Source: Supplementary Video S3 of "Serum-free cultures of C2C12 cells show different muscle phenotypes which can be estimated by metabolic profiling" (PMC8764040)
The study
The authors grow the mouse myoblast line C2C12 for 7 days in plain DMEM, DMEM with animal serum, DMEM with the serum substitute B27, or the defined medium AIM-V. They compare morphology, viability, differentiation and metabolites, with cultured meat in mind.

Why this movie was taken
It is the serum-supplemented condition in a set of three videos (the others are AIM-V and B27), used to assess contractile movement of the cultures at day 7, the stage sampled as myotubes. Cells were seeded on ECL-coated plates, kept 2 days in DMEM with 10% fetal bovine serum, then 5 days in DMEM with 2% horse serum. Single-panel phase contrast, 10X objective, no fluorescent marker. It was recorded with Bandicam screen-capture software (watermark at top), and many consecutive frames are duplicates. Scale bar 100 µm. No clock is printed and the frame interval is not stated.

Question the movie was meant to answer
Do cells in this culture move or contract at day 7, and if so where in the field, how often and how strongly?

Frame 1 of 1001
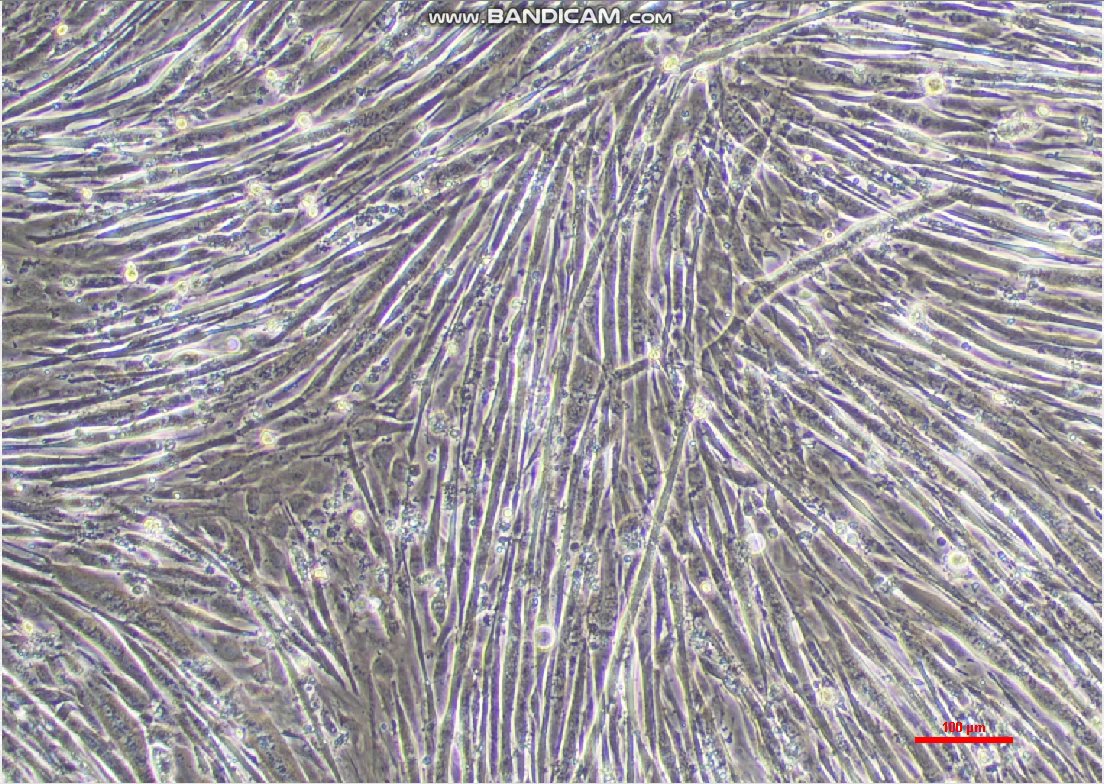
C2C12 myoblasts are proliferating muscle precursors. Lowering serum pushes them out of the cell cycle, and myogenic factors such as MyoD and myogenin then drive fusion into multinucleated myotubes. In mature myotubes, membrane depolarisation releases calcium from the sarcoplasmic reticulum and sarcomeres shorten, so some cultures twitch without a nerve. After five days in 2% horse serum, the movie asks whether any cells here have reached that stage.

The culture is now a confluent, strongly aligned sheet. Slender cells lie side by side in bundles, probably because crowded, elongated cells steer one another by contact. Where bundles of different orientation meet, in the lower left, flatter and less ordered cells fill the junction. A few longer, wider, smooth-edged tubes, roughly 15 µm across and some 250 µm or more long, cut across the grain in the centre and right; these are the best myotube candidates. Many narrow cells could be thin myotubes or unfused myocytes, since nuclei and striations are not resolved. Scattered rounded, phase-bright cells and granular clusters probably include dying or detached cells and debris.

One still cannot show contraction. A twitch should appear as brief shortening along a fibre's axis that tugs its neighbours and then relaxes.

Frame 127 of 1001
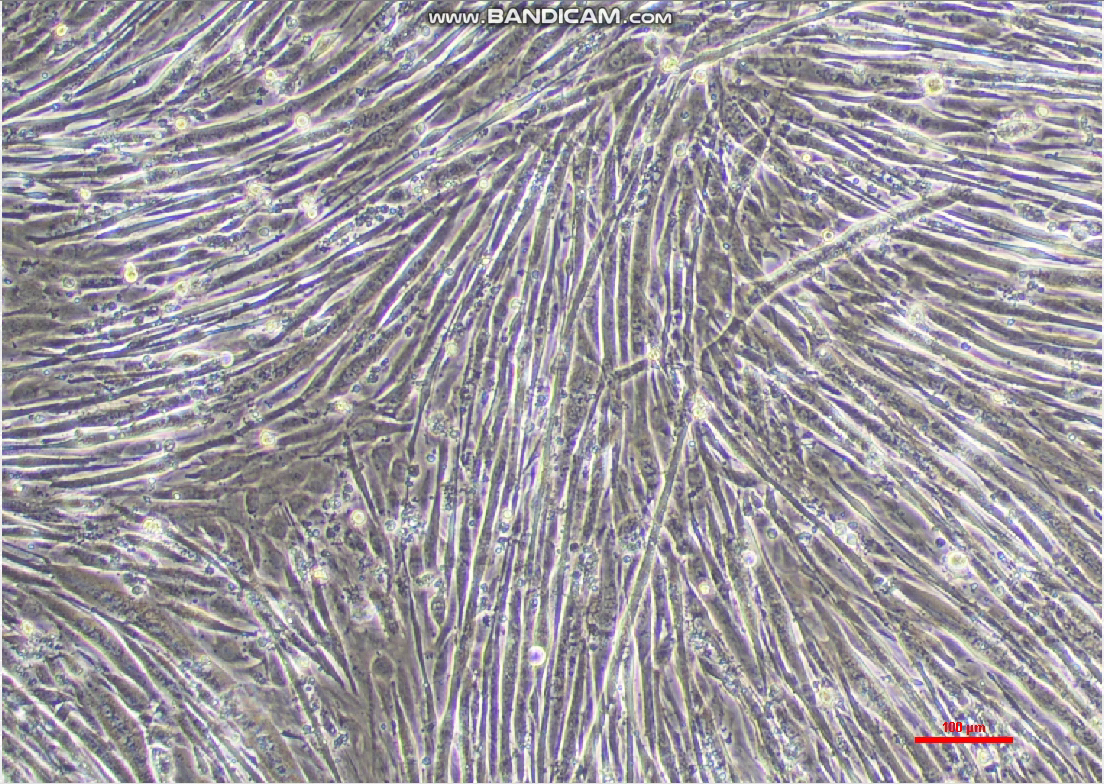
One fibre in the central bundle is already beating. It lies along the bundle's grain, between the fan of cells near the top and the mid-level of the bundle, and it shortens and relaxes about eleven times in this interval, once every 10–12 frames. The part nearer the fan slides down the axis and the part below slides up, so both halves pull toward a point near the middle. Each side moves only about 1–1.5 µm, shortening within some 2–4 frames and relaxing more slowly. Such rhythmic axial shortening needs working sarcomeres and probably repeated calcium release; no label here reports calcium. About 350–400 µm of fibre and the cells hugging it are tugged, while the broad oblique tube, the long one beside the bundle and the flat cells at the junction show no matching movement.

A few smooth, round, phase-bright bodies drift without regard to this beat. Three of them, one over the central bundle and one on each side, glide the same way by roughly 15–20 µm without returning. They have probably lost adhesion and are carried by slow flow in the medium. Most other rounded cells and granular clusters are held on the layer.

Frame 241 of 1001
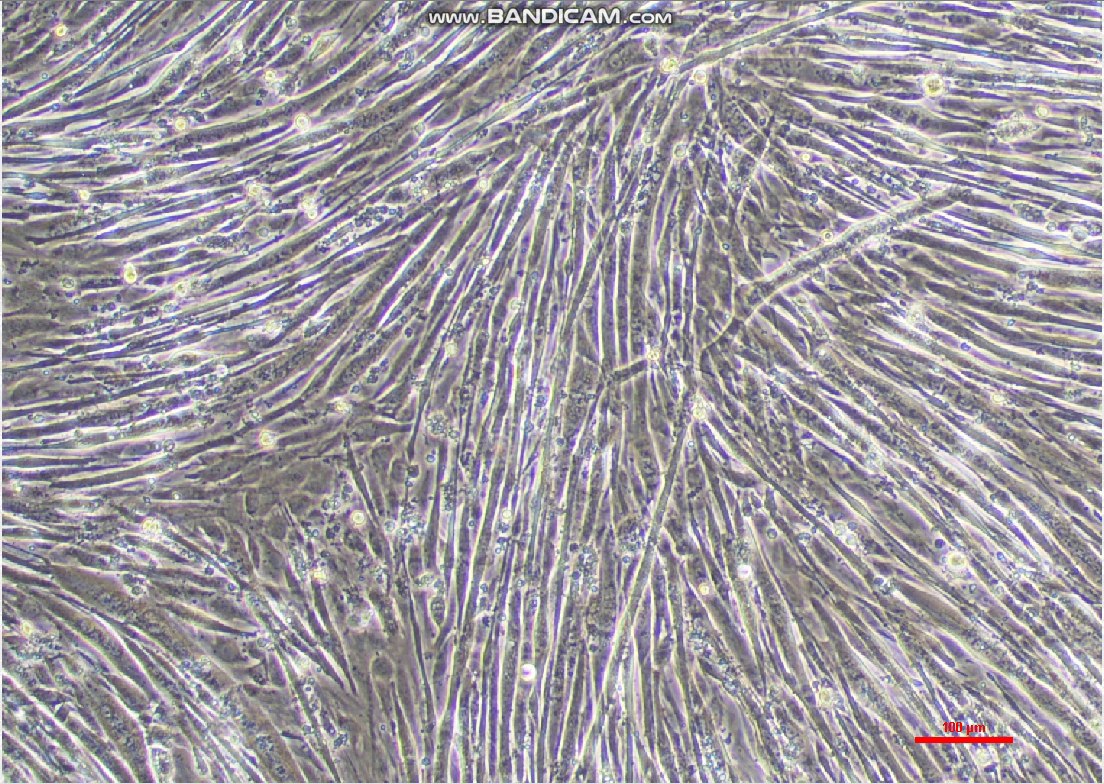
The same single fibre in the central bundle keeps beating, about ten more shortenings at one every 10–12 frames, with no visible fatigue: each half still moves about 1–1.5 µm toward the middle and then returns. A steady rhythm in one cell with silent neighbours suggests that this myotube probably paces itself by its own membrane or calcium oscillation, and that excitation is not spreading through the sheet. A small rounded cell stuck against its flank and the granules on it are jerked with each beat, whereas the broad oblique tube, the long one beside the bundle and the junction cells stay still. Those silent tubes could lack organised sarcomeres or simply not be firing; phase contrast cannot separate these.

The three loose, round bodies keep drifting together, by roughly 12–20 µm in small steps. They move partly across the grain of the fibres and never rebound, unlike the beating fibre, which supports passive transport by the medium. They are probably detached, dying cells, and their travel should not be counted as muscle activity.

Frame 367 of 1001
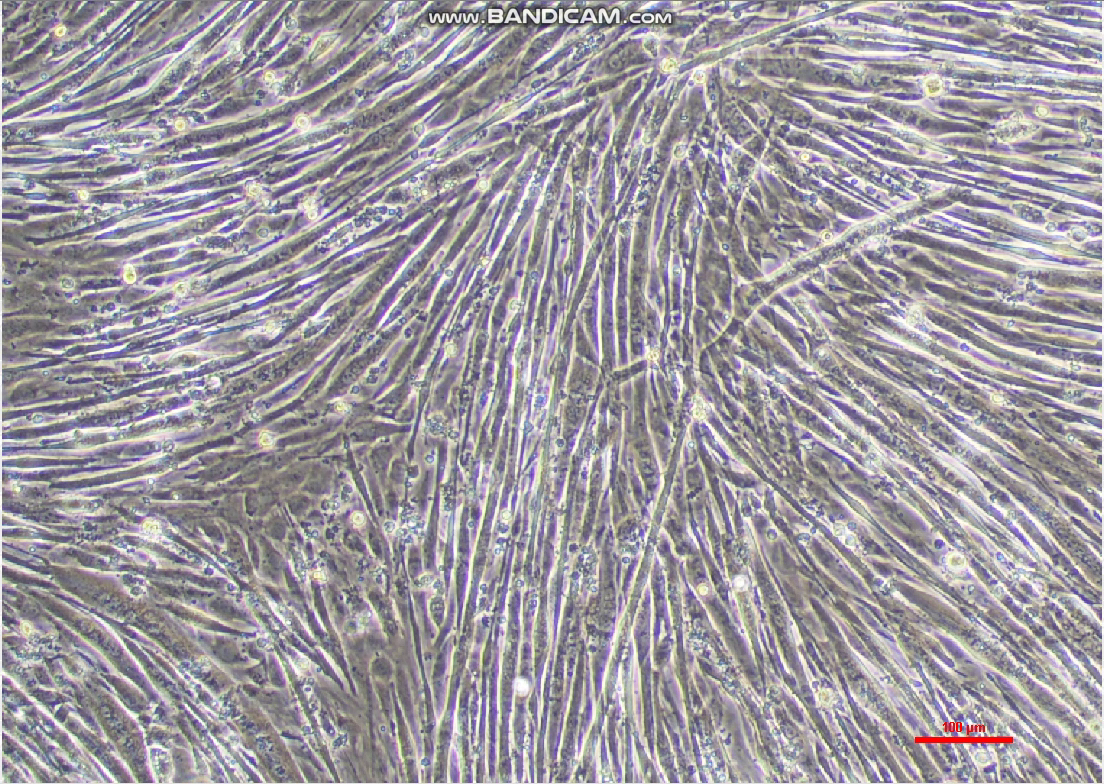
The central-bundle fibre beats on, about eleven times in this interval at close to the earlier rhythm, shortening toward the same mid-length point each time. That the convergence point does not wander fits a fixed contractile zone within the myotube; the outer stretches, which move less and less toward their ends, are probably pulled passively. The other long candidates, including the oblique one on the right and the one running down beside the central bundle, show no beat-locked movement, so force from this one cell is absorbed within a few cell widths.

The loose round bodies drift on in the same direction, by roughly 9–16 µm, without rebound. The two over the centre and right also lose their dark inner marking and become more evenly bright. They are probably rolling or changing height in the medium, since a small focus shift could do the same; this need not mean a change inside the cell.

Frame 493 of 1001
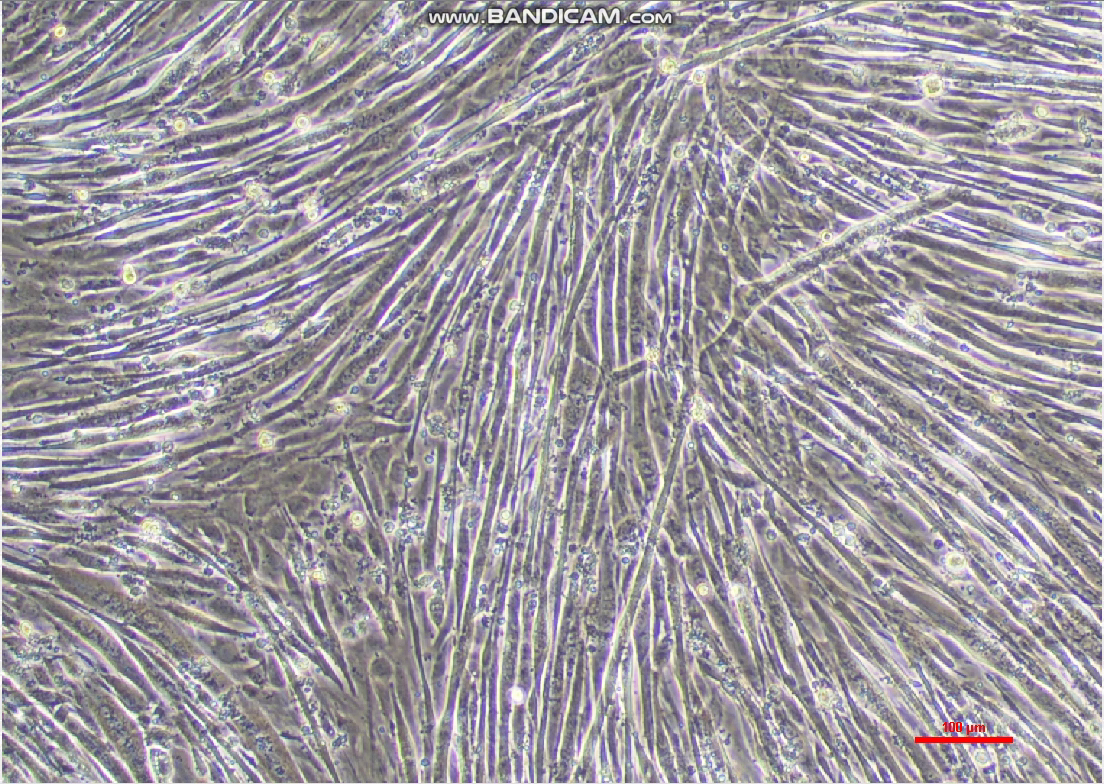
The single active fibre keeps its rhythm, about eleven shortenings at roughly one every 12 frames, perhaps slightly slower than at the start, and its stroke is undiminished. Muscle relaxation is complete between beats: the fibre returns to the same resting length and does not creep into a sustained contraction. The oblique candidate, the long one beside the central bundle and the junction cells remain unmoved by it.

The loose round bodies still drift the same way without rebound, now by only about 9–13 µm. A fading current cannot be the whole reason, because a fainter body over the far-right bundles still moves some 20–25 µm and large out-of-focus shadows higher in the medium move about 50 µm over a similar span. Flow is slower near a surface, so the well-focused cells are probably slowing as they sink toward the layer. None of this is force from the muscle cells.

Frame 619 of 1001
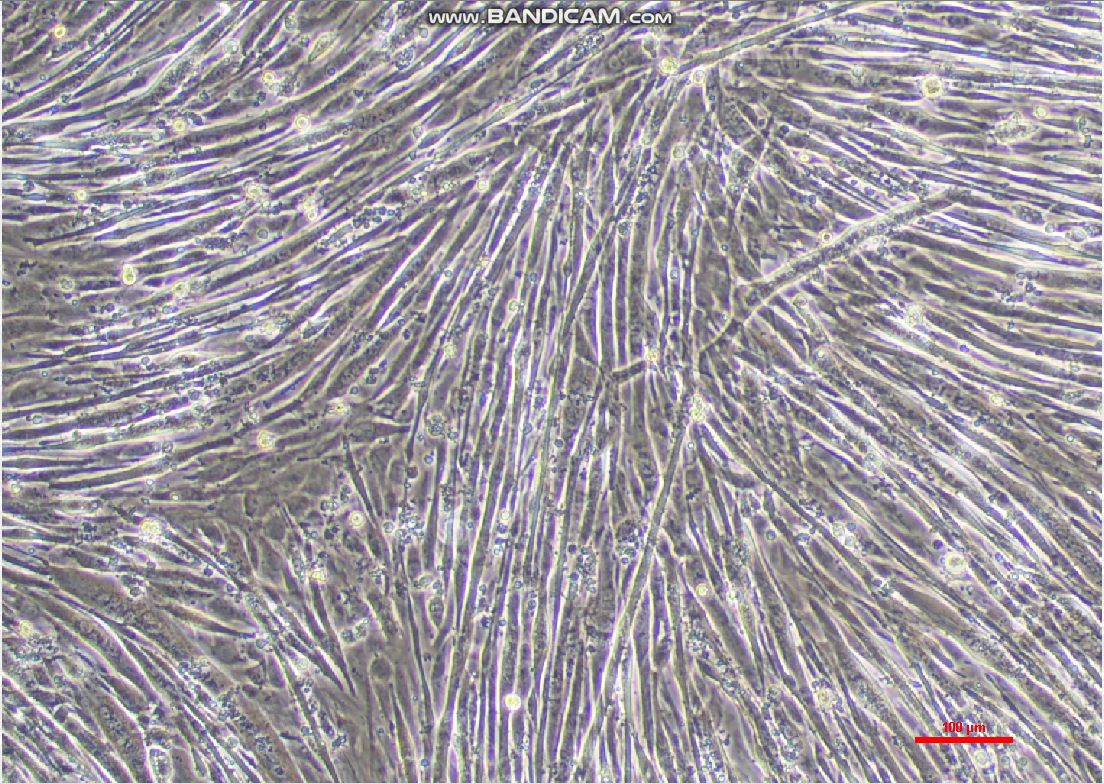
The central-bundle fibre contracts about eleven more times, one beat every 10–14 frames, with the same two halves drawing together by 1–1.5 µm each. Small beat-to-beat variation in the interval is what a self-paced cell would show, though sampling limits how finely it can be judged. The activity has not recruited any neighbour: the oblique myotube candidate, the long one beside the central bundle and the flatter cells at the bundle junction keep their outlines and show no local pull and relaxation. Their stillness cannot tell whether they lack working sarcomeres or simply are not being excited.

The loose round bodies over the central bundle and to its left creep on in the same direction by only about 7–10 µm, without rebound, while bodies further out of focus continue at their earlier pace. This supports growing drag near the layer over a fading current. The central body also gains a sharper dark rim, probably by settling or rolling, so its change need not reflect altered physiology.

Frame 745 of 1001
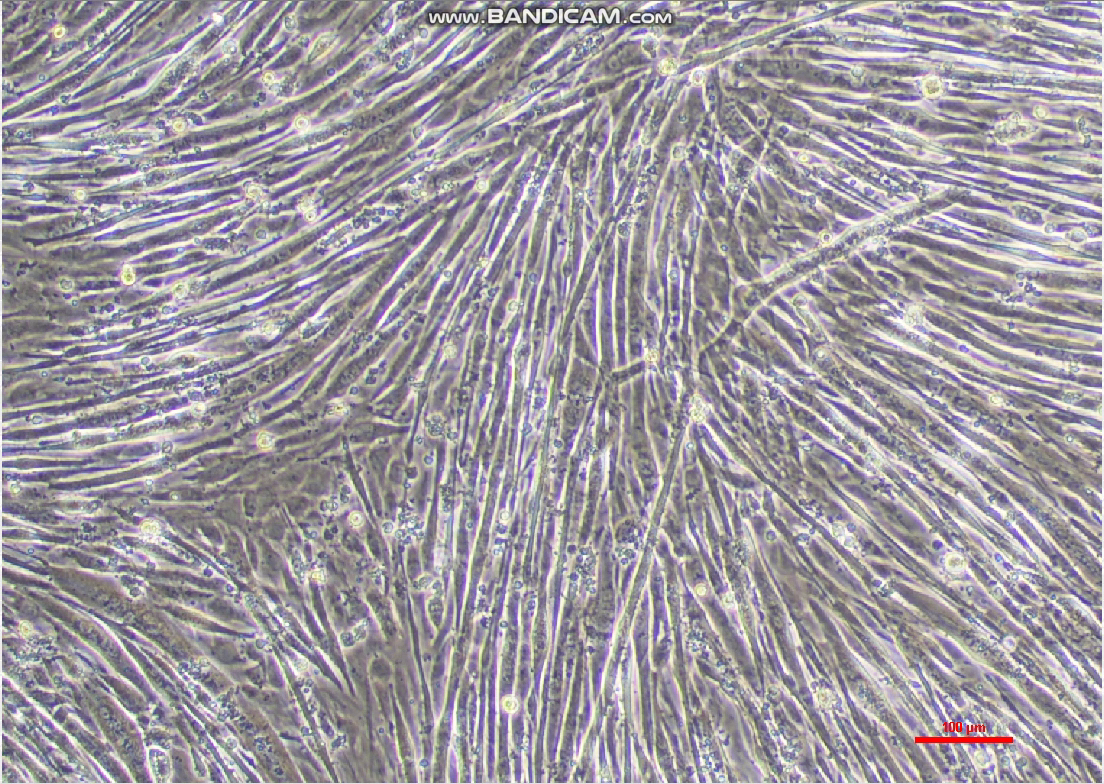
The beating fibre in the central bundle carries on, about eleven shortenings in this interval with unchanged stroke. Sustained activity without loss of amplitude means that this cell keeps up its supply of ATP and resets its calcium between beats well enough not to fail or lock up. The oblique myotube candidate, the long one beside the central bundle and the flatter cells at the bundle junction keep their lengths and contacts, so contraction stays confined to one fibre and the cells pressed against it.

The loose cell lower down over the central bundle has nearly stopped, creeping only about 2–4 µm the same way, and it again shows a darker centre, probably from rolling or settling. Another rounded body sharpens over the right-hand bundles while it drifts about 20 µm the same way, so it is probably coming into focus as it sinks. Flow in the medium therefore continues, and the stopped cell has most likely come to rest on the layer.

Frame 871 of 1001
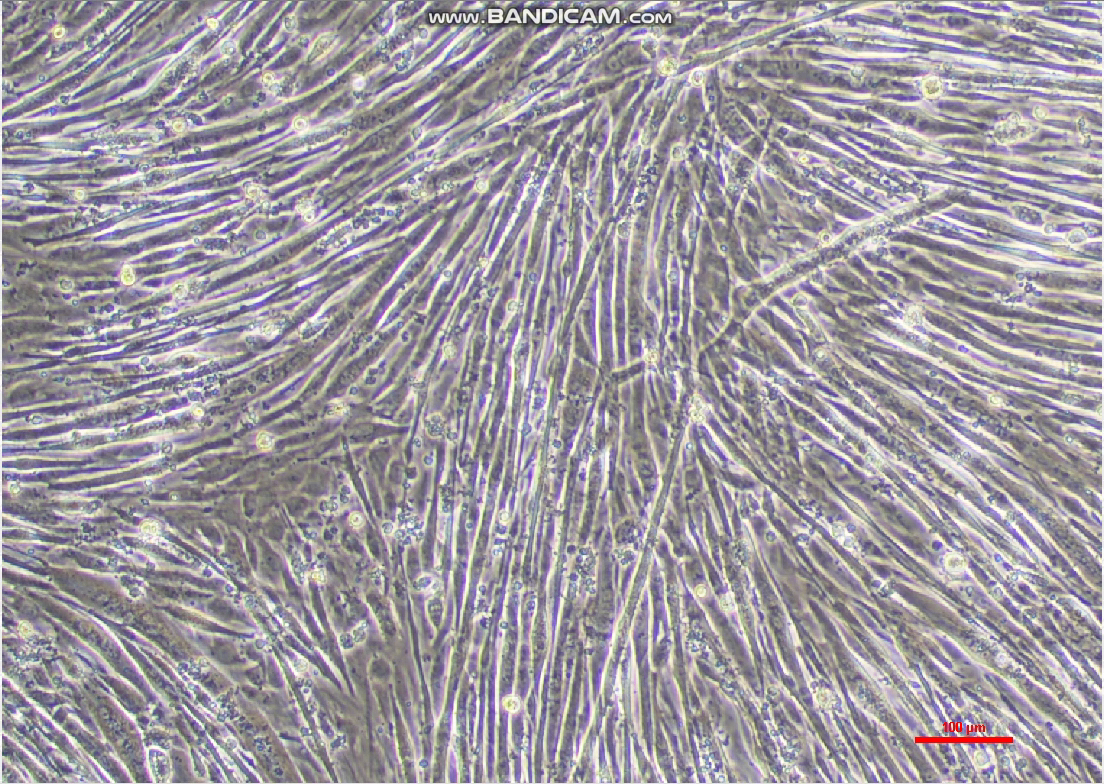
The central-bundle fibre beats about ten more times, one every 12 frames or so, still shortening toward its middle. It is not the most obvious tube in the field: the oblique candidate, the long one beside the bundle and the short fibre bridging the bundle are silent, while this narrower strand, lying in line with its neighbours, contracts. Visible width is therefore a poor guide to which cells here have built a working contractile apparatus. Granules and a rounded cell on the active fibre move with it; those on other fibres are not tugged.

The loose cell low over the central bundle is now almost stationary, moving about 2 µm, as expected if it has settled onto the layer. Another rounded, phase-bright body becomes distinct over the upper-left bundles after drifting about 25 µm the same way as the others, so it is probably sinking into focus while the current still runs.

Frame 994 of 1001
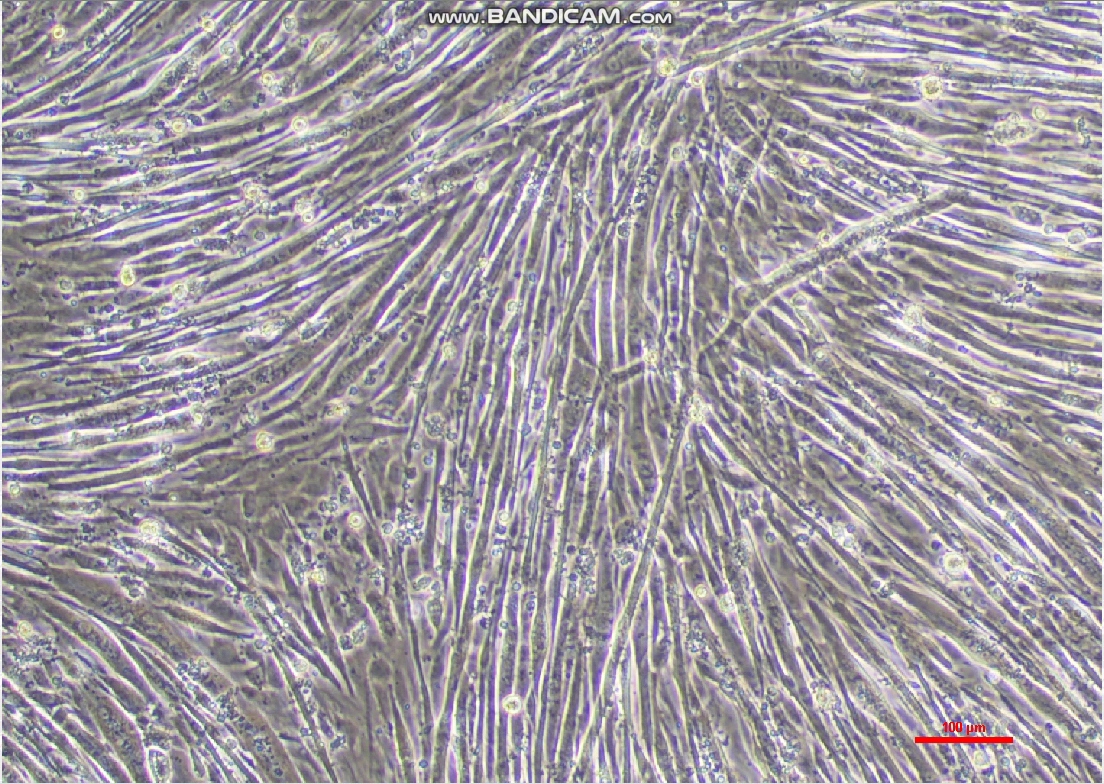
The same fibre is still beating as the recording nears its end, about ten times in this interval at one beat per 12 frames, with each half moving 1–1.5 µm toward the middle. One myotube in this field has thus contracted throughout at a nearly steady rate, and no second site has joined it. The short fibre bridging the bundle, the oblique candidate and the long one beside the bundle keep their length and contacts.

The loose cell low over the central bundle hardly moves, as expected if it has settled. The rounded body over the upper-left bundles drifts about another 25 µm and dims, which fits a floating cell changing height or focus in a current that has not stopped.

Silence in the other fibres does not mean failed differentiation. They may be fused but probably either lack organised sarcomeres or are not firing. In other work C2C12 myotubes under standard conditions seldom show robust contraction or striations (PMC4650824). Electrical stimulation, calcium imaging and myosin or α-actinin staining would help separate these possibilities.

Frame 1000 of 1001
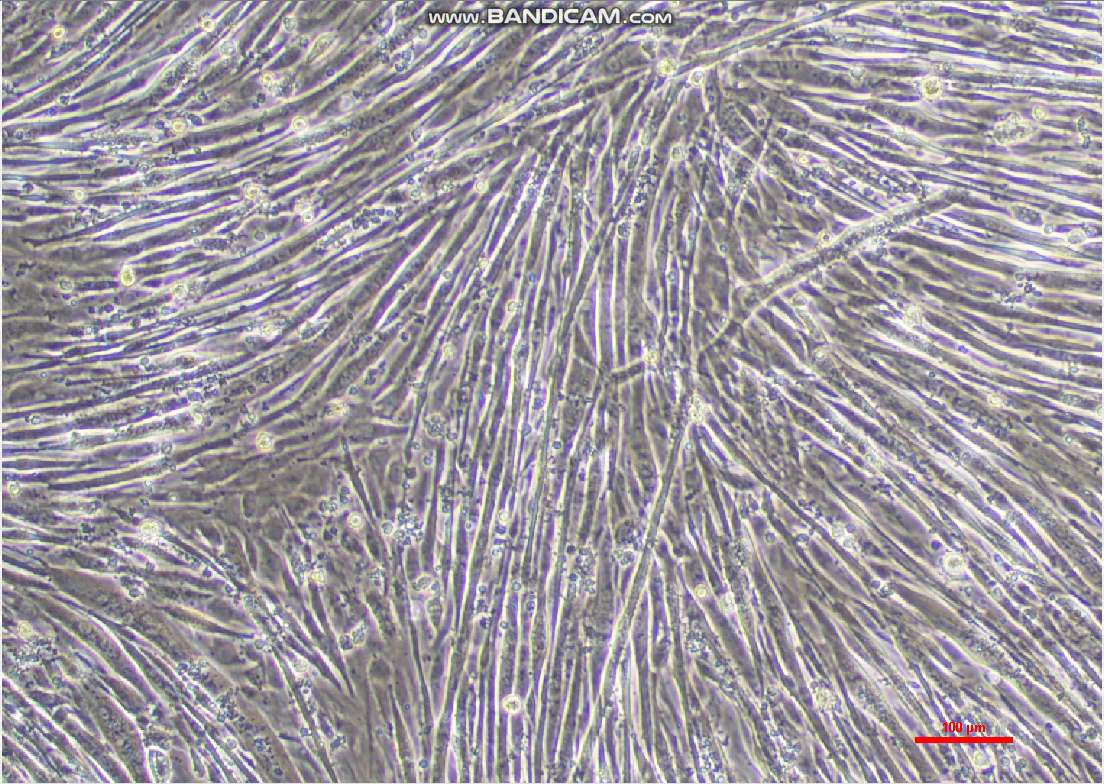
The active fibre in the central bundle gives one more twitch in these last few frames: its two halves move toward the middle within about two frames, stay close for the next two and then begin to relax. This closely sampled beat shows the asymmetry typical of a muscle twitch, quick shortening and slower recovery. The short fibre bridging the bundle, the long myotube candidate beside it and the oblique one to the right keep their length and contacts, and the settled cell low over the central bundle does not measurably move.

The conclusion for this field is rhythmic, weak contraction of a single fibre, with no detectable contraction in the rest. The quiet fibres may not be firing spontaneously or may not yet be able to shorten visibly.

